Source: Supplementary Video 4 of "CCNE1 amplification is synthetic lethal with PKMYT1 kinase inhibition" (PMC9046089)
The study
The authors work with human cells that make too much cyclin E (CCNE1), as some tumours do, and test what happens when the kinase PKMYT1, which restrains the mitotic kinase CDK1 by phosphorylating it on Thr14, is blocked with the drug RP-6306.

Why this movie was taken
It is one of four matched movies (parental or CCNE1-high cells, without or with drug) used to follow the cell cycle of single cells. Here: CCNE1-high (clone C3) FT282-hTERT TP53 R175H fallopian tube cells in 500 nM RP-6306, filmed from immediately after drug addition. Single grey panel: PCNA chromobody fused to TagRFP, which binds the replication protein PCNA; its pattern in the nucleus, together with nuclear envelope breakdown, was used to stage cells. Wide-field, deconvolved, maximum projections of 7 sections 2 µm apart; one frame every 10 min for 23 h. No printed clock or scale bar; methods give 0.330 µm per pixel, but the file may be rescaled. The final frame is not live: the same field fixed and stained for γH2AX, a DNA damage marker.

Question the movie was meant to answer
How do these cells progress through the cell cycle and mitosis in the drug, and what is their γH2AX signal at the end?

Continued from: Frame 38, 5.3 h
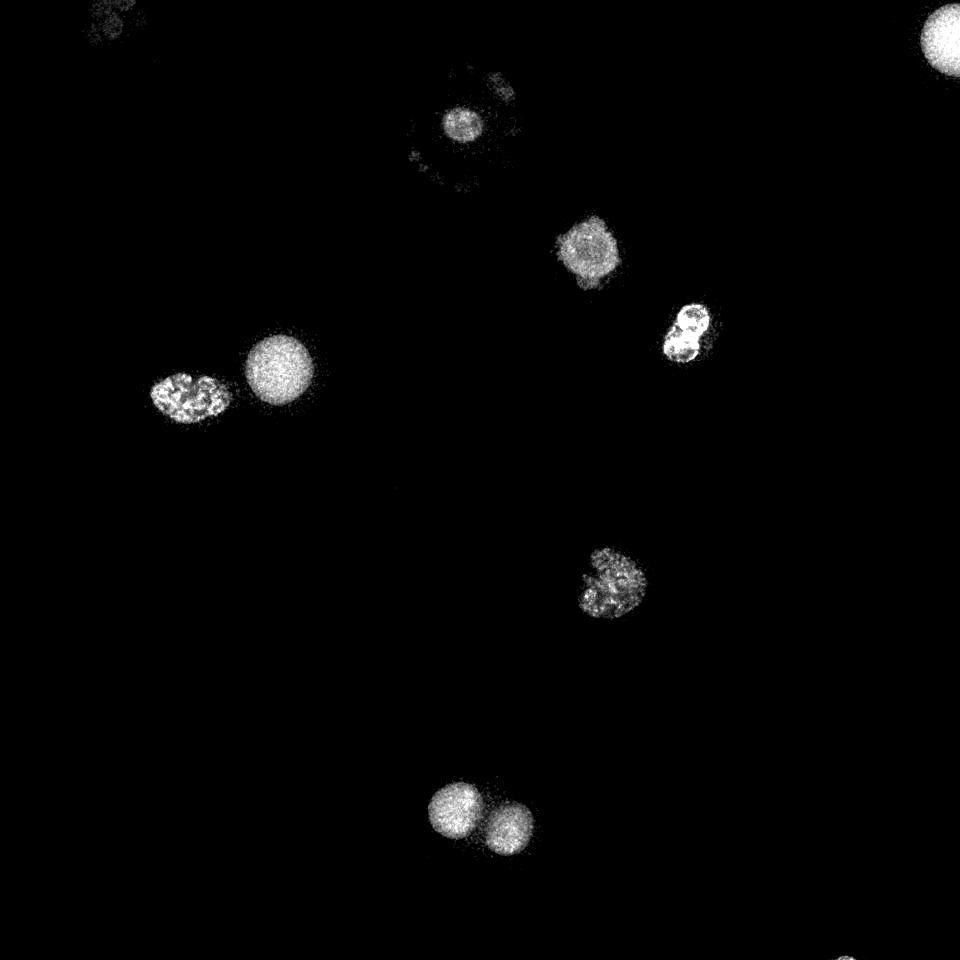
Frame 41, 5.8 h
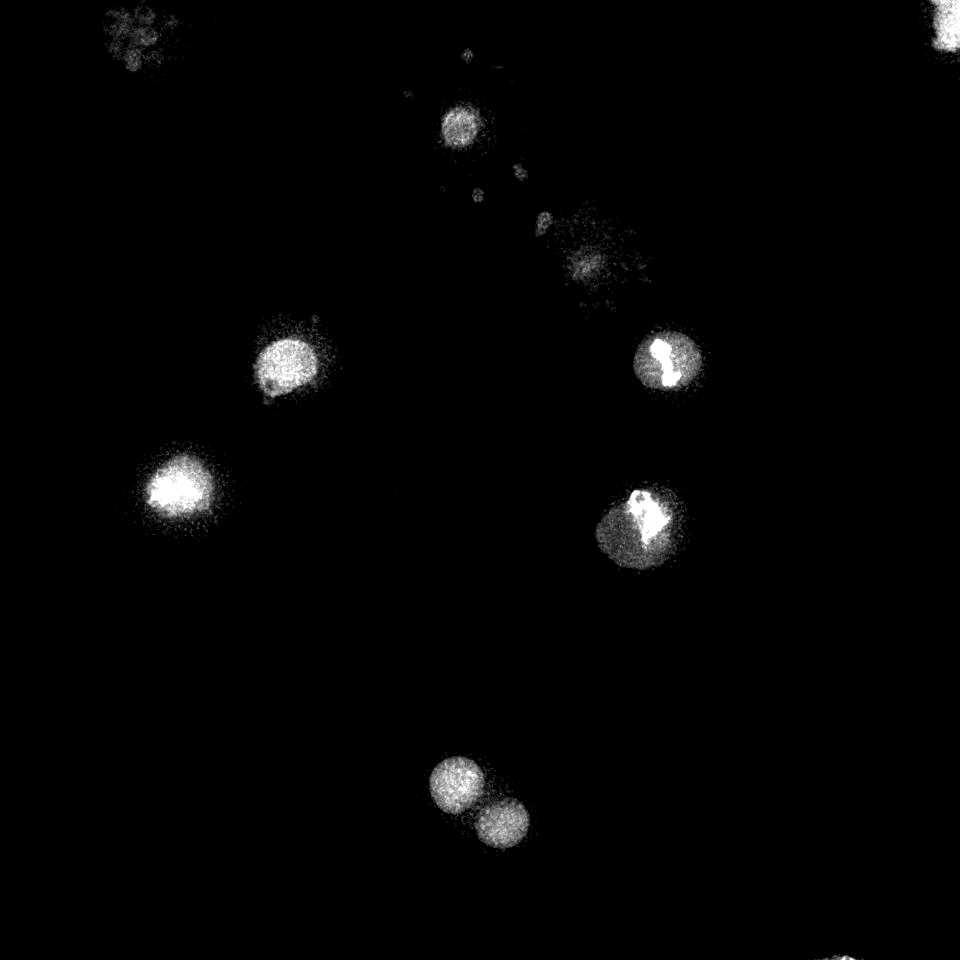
Three more PCNA-loaded nuclei appear to be driven into premature mitosis. The right-hand cell has released reporter by 5.4 h, leaving a bright two-lobed mass in a rounding cell, which confirms the compaction I suspected at 5.3 h. The left S-phase nucleus keeps its foci to 5.6 h, then rounds around a bright core in haze by 5.8 h. The lobed nucleus also collapses to a bright, off-centre mass within one frame. If it did re-form after failed segregation, this is a second entry, with CDK1 probably reactivating before its DNA is copied or repaired; overlap with another cell is possible.

The central cell's arrest becomes unstable about 2.2 h after breakdown: it bulges at 5.4 h, extrudes a large bleb, then contracts without dividing. Slippage or early death could follow. The once-blebbing cell smooths, then dims amid scattered marginal patches by 5.8 h, so re-spreading now seems likelier than death, though lysis remains possible. The lowest pair stay round and undivided.

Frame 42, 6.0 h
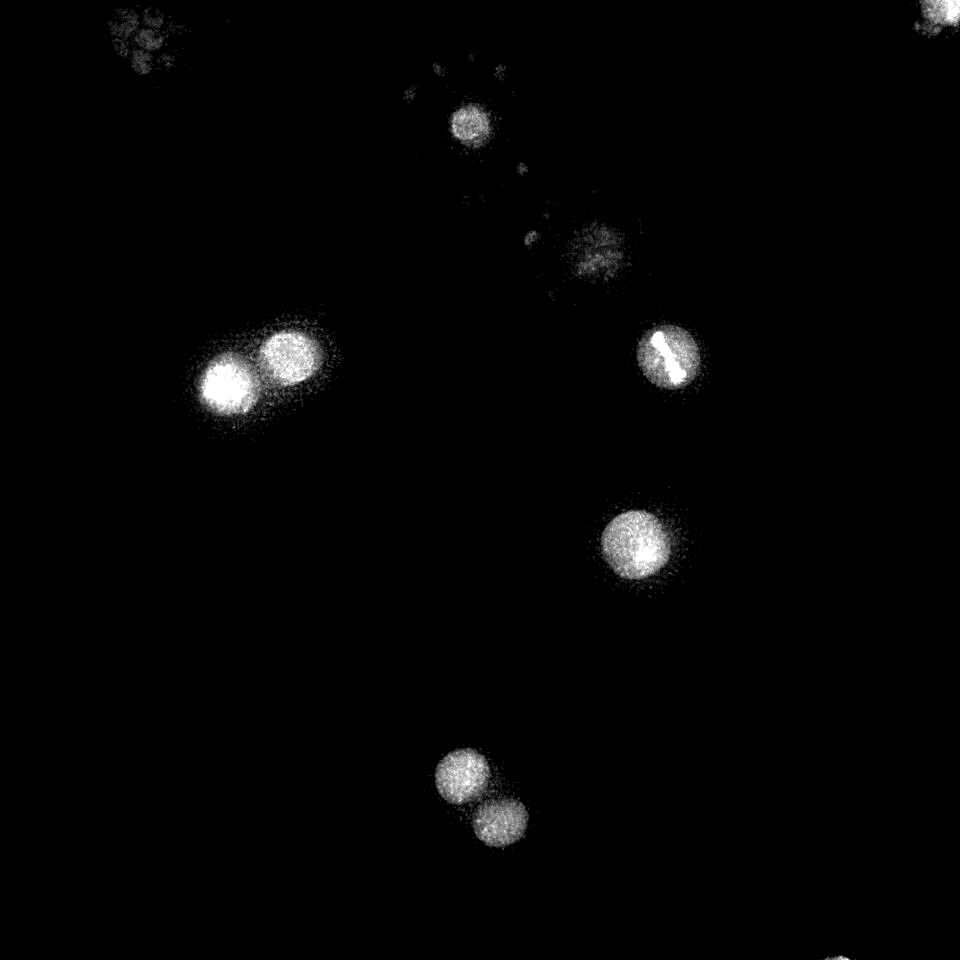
The right-hand cell shows that premature mitosis need not be wholly disordered. About half an hour after envelope breakdown, its two-lobed mass has straightened into a compact bar across the round cell, probably a metaphase-like plate seen edge-on. Its spindle can therefore apparently gather the chromosomes while PCNA is still bound to them, though alignment does not show that the DNA is fully copied.

The formerly lobed nucleus's cell behaves differently: its bright mass gives way to nearly even reporter with one residual patch, as expected if PCNA unloads within about 10 to 20 minutes.

The left cell, still bright-cored, shifts about two cell widths to touch the central cell, probably pulled by adhesions as it rounds and detaches. The central cell is smooth and round again, so its blebbing was reversible and arrest continues.

The once-blebbing cell's body persists, larger and speckled, making lysis less likely. The lowest pair remain undivided.

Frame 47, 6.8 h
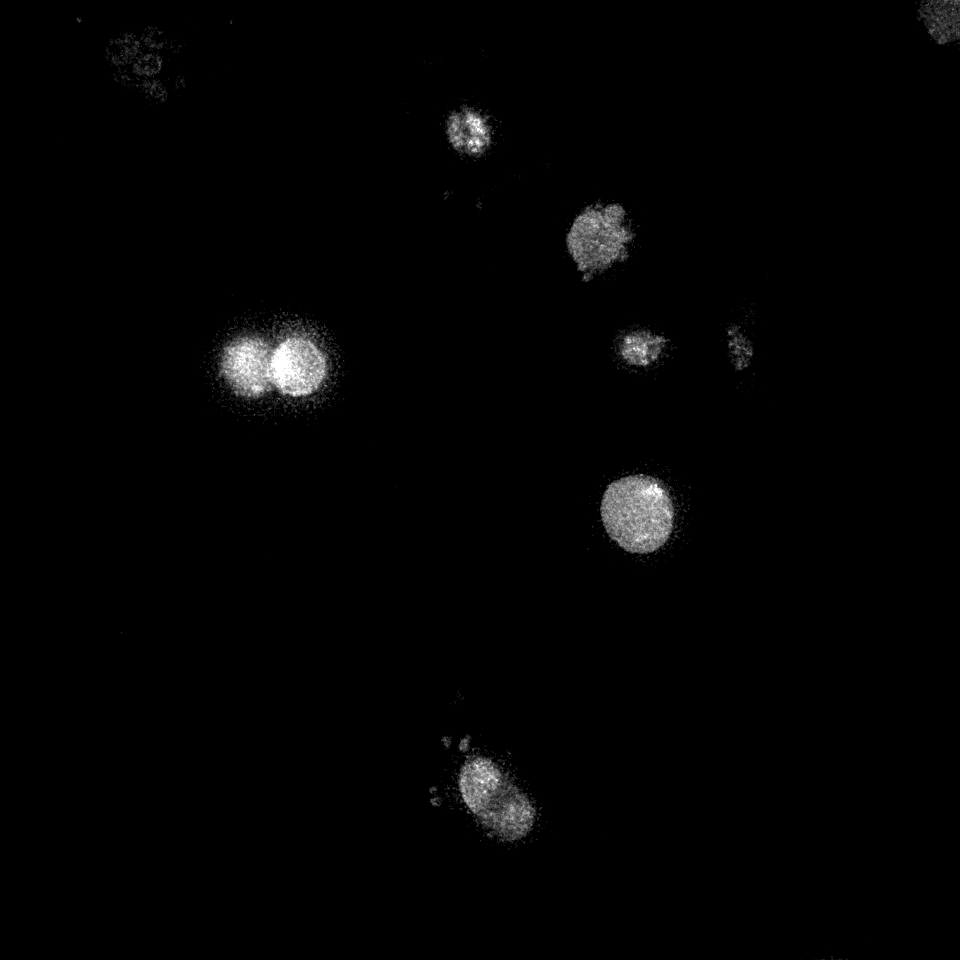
The right-hand cell becomes the first here to go from premature mitosis to cleavage, but segregation looks faulty. By 6.1 h it is furrowing while bright PCNA-bearing clumps sit near the cleavage plane, where the plate's ends had been, rather than as two separated sets. Two rounded halves at 6.3 h flatten into a speckled nucleus-like body and a fainter, ragged one by 6.8 h, and whether a membrane fully separates them cannot be told from a nuclear reporter. Alignment was therefore no guarantee of clean separation; unreplicated or broken DNA probably held chromosomes back.

The lowest pair exit mitosis together without dividing, about 2.5 h after envelope breakdown: they bleb at 6.3 h, contract, then spread around oval, nucleus-like bodies by 6.8 h. This repeats the slippage-like sequence of the upper cell, whose small body now gains bright PCNA foci, supporting a re-formed nucleus loading clamps for replication or repair.

The once-blebbing cell contracts and blebs yet again. The left cell loses its bright core, while the central cell remains undivided after about 3.6 h.

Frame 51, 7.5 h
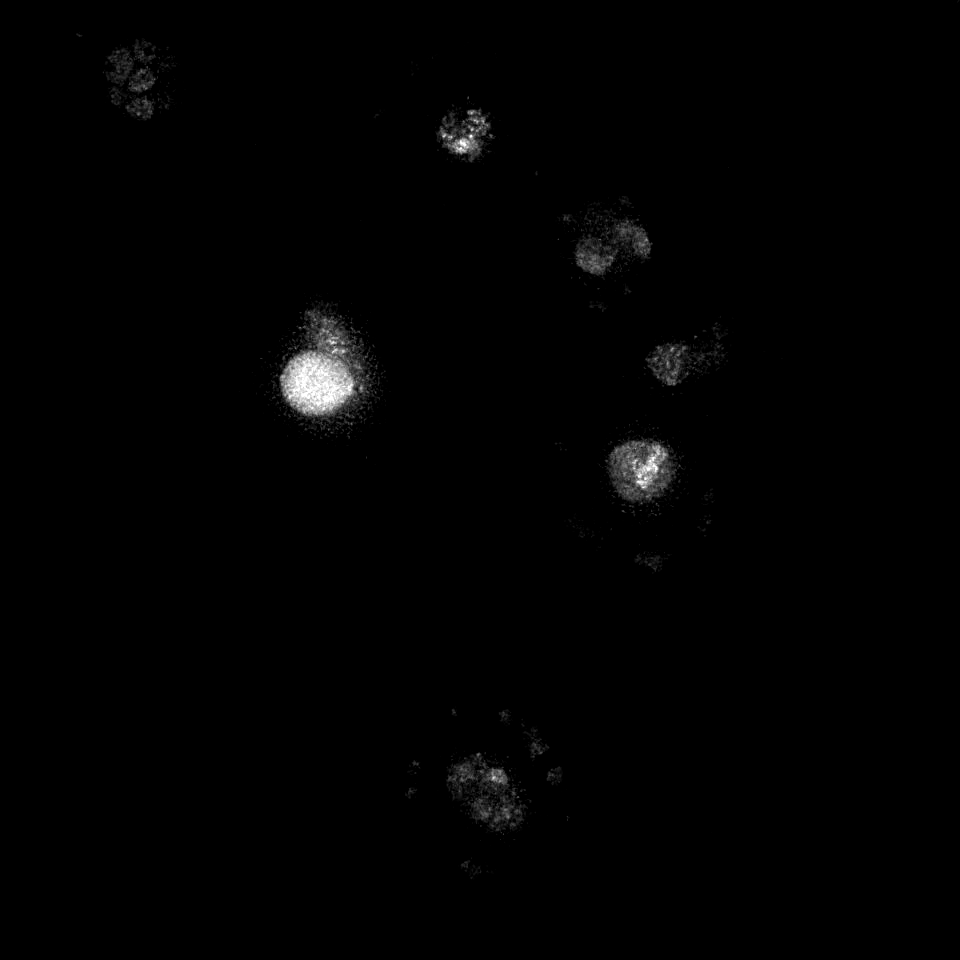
Mitotic exit without division now dominates, and the re-forming nuclei look abnormal. The formerly lobed nucleus's cell bulges at 7.2 h, about 1.4 h after its apparent envelope breakdown, then contracts and spreads around one round body, with faint patches at what are probably its margins. PCNA is strongly clumped inside that body, either reloaded for replication or repair or retained on damaged chromatin. The once-blebbing cell smooths at 7.2 h, then flattens again and at 7.5 h shows two dim bodies without a furrow, possibly a fragmented nucleus.

The central cell probably leaves its arrest about 4 h after breakdown, collapsing into haze beside its still-round neighbour at 7.2 h. Overlap leaves its identity, and slippage versus rupture, uncertain.

The dim cell in the upper-left corner of the field, which flattened out of its first premature mitosis at about 3 h, now clearly holds several small round bodies, consistent with micronuclei from failed segregation. The upper cell's PCNA foci coarsen, while the lowest pair dim and spread over one another inside a ring of marginal patches, so their nuclei cannot be assigned to one cell or two.

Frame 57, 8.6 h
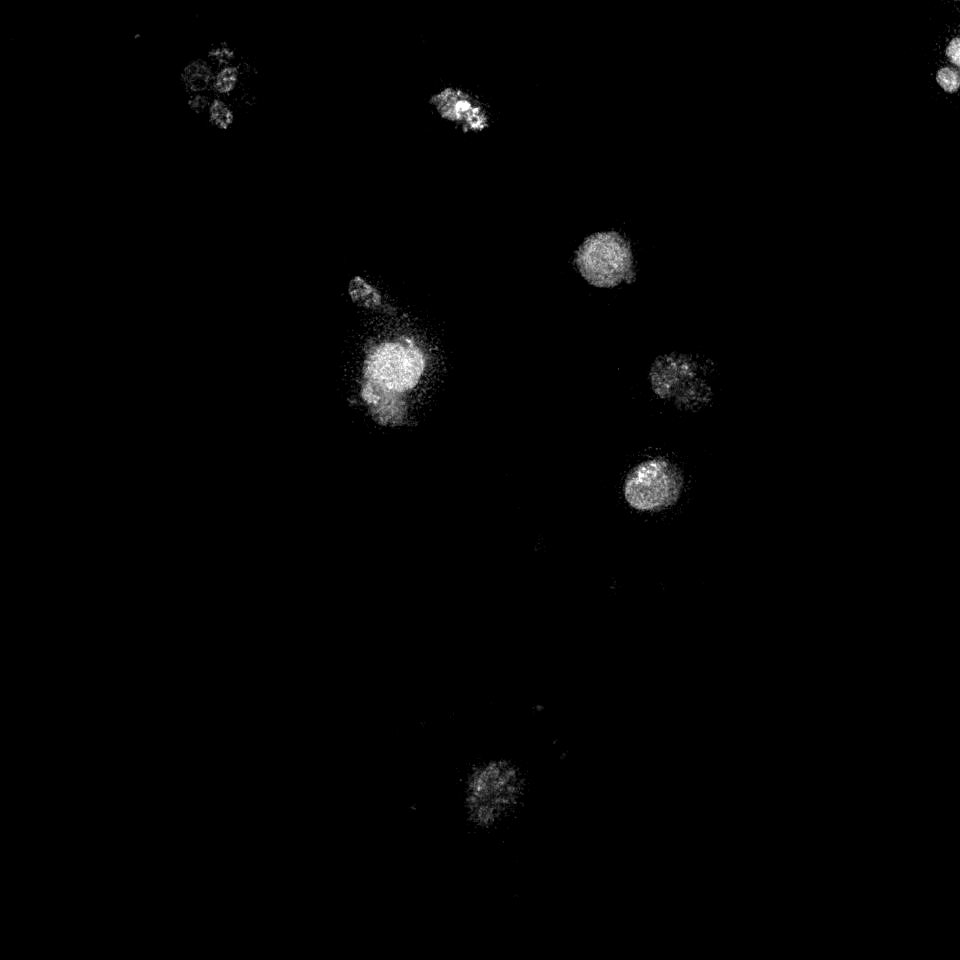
Cells that left mitosis without dividing are rebuilding abnormal nuclei that load PCNA. In the upper-left cell the small bodies sharpen and several gain foci by 8.6 h, but unequally, which supports micronuclei that differ in import or replication competence. The upper cell's foci merge into a large clump as its nucleus elongates, perhaps late replication, damaged DNA or renewed compaction. The formerly lobed nucleus's cell forms a smoother oval nucleus with PCNA concentrated toward one side. The haze beside the bright round cell draws away into a small, textured body, favouring slippage over rupture. That bright cell stays undivided, then extrudes a large bleb at 8.6 h, about 2.8 h after breakdown if it is the left cell.

The once-blebbing cell's two bodies do not persist; it contracts, blebs at 8.4 h and rounds again with even reporter. This is its third rounding since 5.1 h, at intervals of about 100 minutes, a regularity that suggests an internal rhythm, in CDK1 activity or cortical contraction, rather than dying. The lowest pair stay superimposed as one dim outline. The divided cell's unequal bodies remain together, and two smooth bodies enter at the upper-right edge, history unknown.

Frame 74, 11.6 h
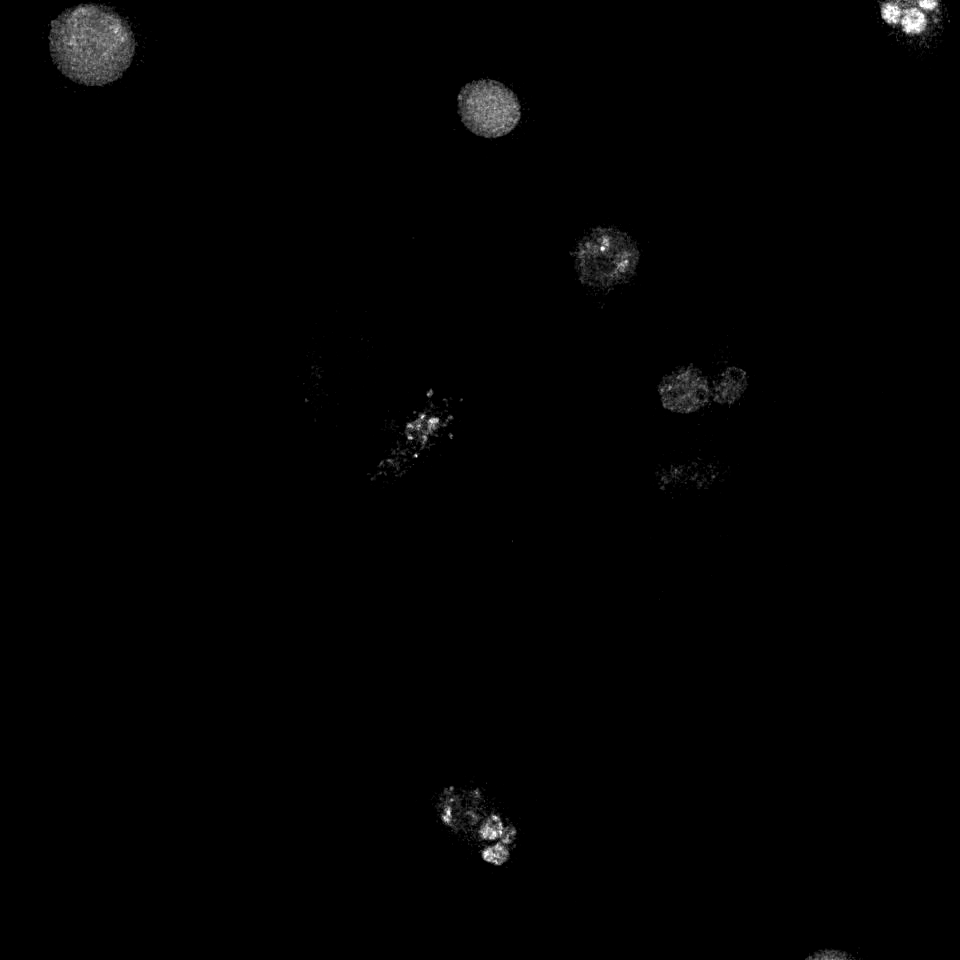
Cells that slipped out of mitosis with abnormal nuclei now appear to be driven back in, probably because CDK1 still lacks the Thr14 brake. The upper cell's dense PCNA clumps persist to 10.5 h, then give way to even reporter in a round cell by 11.1 h. The upper-left micronucleated cell is probably replaced by the large round cell with two bright clumps at 11.1 h, which even out by 11.6 h, though it could be a newcomer. Its large size would suit a cell that had failed to divide. The small textured body also re-enters: by 9.1 h a round cell holds a PCNA clump there, then evens out, swells and fades to a trace by 11 h, through spreading or lysis. Its neighbour exits undivided at about 9.0 h to a fragmented, focus-rich body.

The lowest pair resolve into unequal, micronucleus-like bodies and act as two cells. By 10.5 h one has rounded with nearly even reporter and by 11.1 h has fallen back to dim foci, while the other keeps several intact small nuclei that gain PCNA. CDK1 activation is therefore not shared between them. The once-blebbing cell rounds again at about 10.4 h and once more from 11.6 h, with PCNA clumps gathering in between. The formerly lobed nucleus fades, through rupture or flattening, while the divided cell's two bodies persist.

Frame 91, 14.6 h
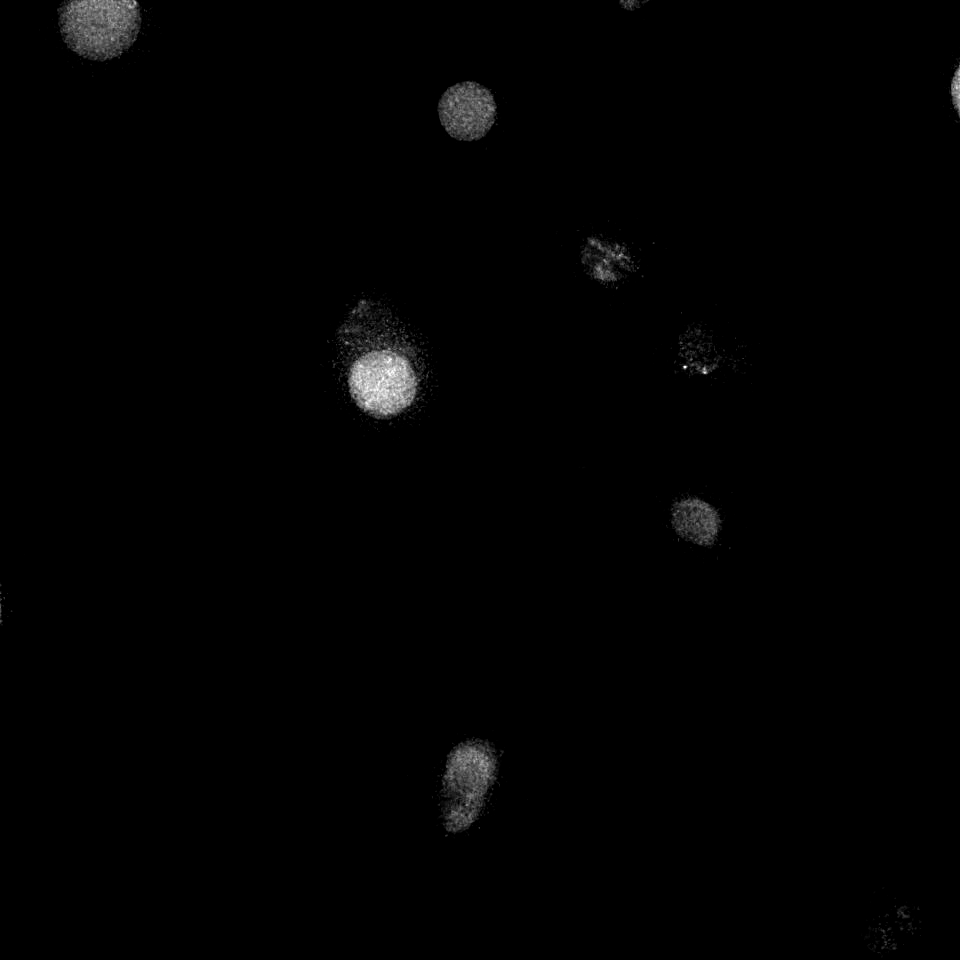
Abnormal nuclei are loading PCNA and then breaking down again, so repeated premature mitosis now dominates, probably because CDK1 still lacks its Thr14 brake. The central fragmented nucleus gathers dense foci to 13.9 h, becomes a bright rounded cell with clumps by 14.0 h, and has even reporter by 14.6 h, as expected if the clamps unload after entry. The lowest pair do this separately: one loses the foci on its small nuclei by 12.5 h, its partner only at about 13.2 h, its second entry in about 2.5 h. The bodies at the upper-right edge give way to a round cell with a PCNA clump at 12.3 to 12.6 h.

The divided cell's two bodies intensify, press together, and by 13.0 h lie within one round cell, so they were probably nuclei in shared cytoplasm after failed cytokinesis. That cell then collapses to faint speckles, through slippage or death. The faded patches beside the central and divided cells regain signal and round up, so neither had lysed.

The upper cell slips undivided by 12.6 h, keeps an elongated, weakly patched nucleus, then within one frame at 14.2 h becomes round with even reporter, probably a third entry. The once-blebbing cell rounds twice more, keeping its interval of roughly 100 minutes. The large upper-left cell stays arrested for over 3 h.

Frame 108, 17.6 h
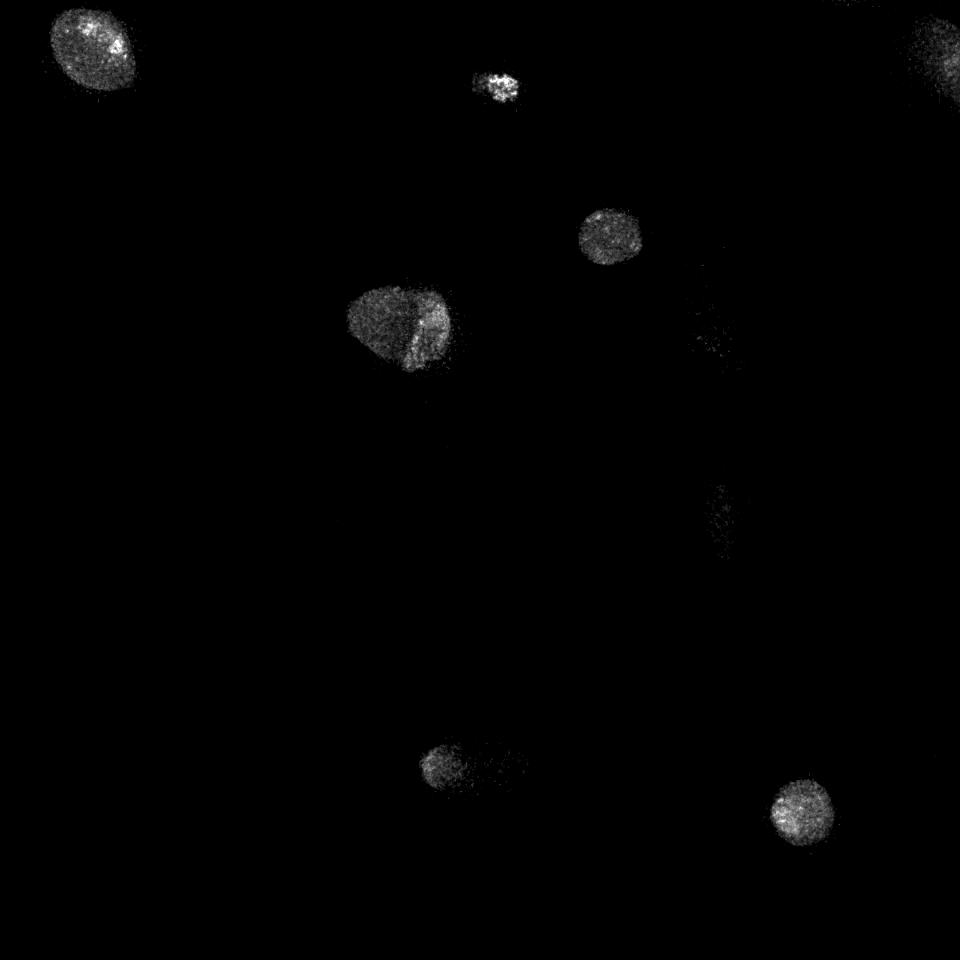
Cells keep cycling between mitotic-like rounding and undivided exit, with no clean division, as expected if CDK1 remains poorly restrained. The upper cell loses its even, rounded signal by 15.6 h, shrinks to a small dim body by 16.0 h and holds dense PCNA foci by 17.0 h. That supports a third slippage and rapid clamp reloading, either for replication, which cyclin E/CDK2 could hasten, or for repair. The large upper-left cell stays round until 17.0 h, about 6 h after its apparent entry, then becomes oval with PCNA patches, probably on re-forming nuclei. The once-blebbing cell again rounds twice, at about 15.5 and 17.4 h, so its rhythm persists.

The central cell dims and flattens by 15.6 h, then both it and its neighbour contract against a sharp shared border; whether they are separate cells is unclear. The lowest pair, superimposed until 16.2 h, part into two smooth bodies at 16.5 h, then touch again as one fades first, probably by flattening. This is two existing cells moving apart, not a new division.

The faint lower-right cell gathers PCNA on two bodies by 17.4 h and within one frame becomes a single bright, round cell, so dim speckles need not mean death. Two right-hand cells nearly vanish, through spreading or lysis.

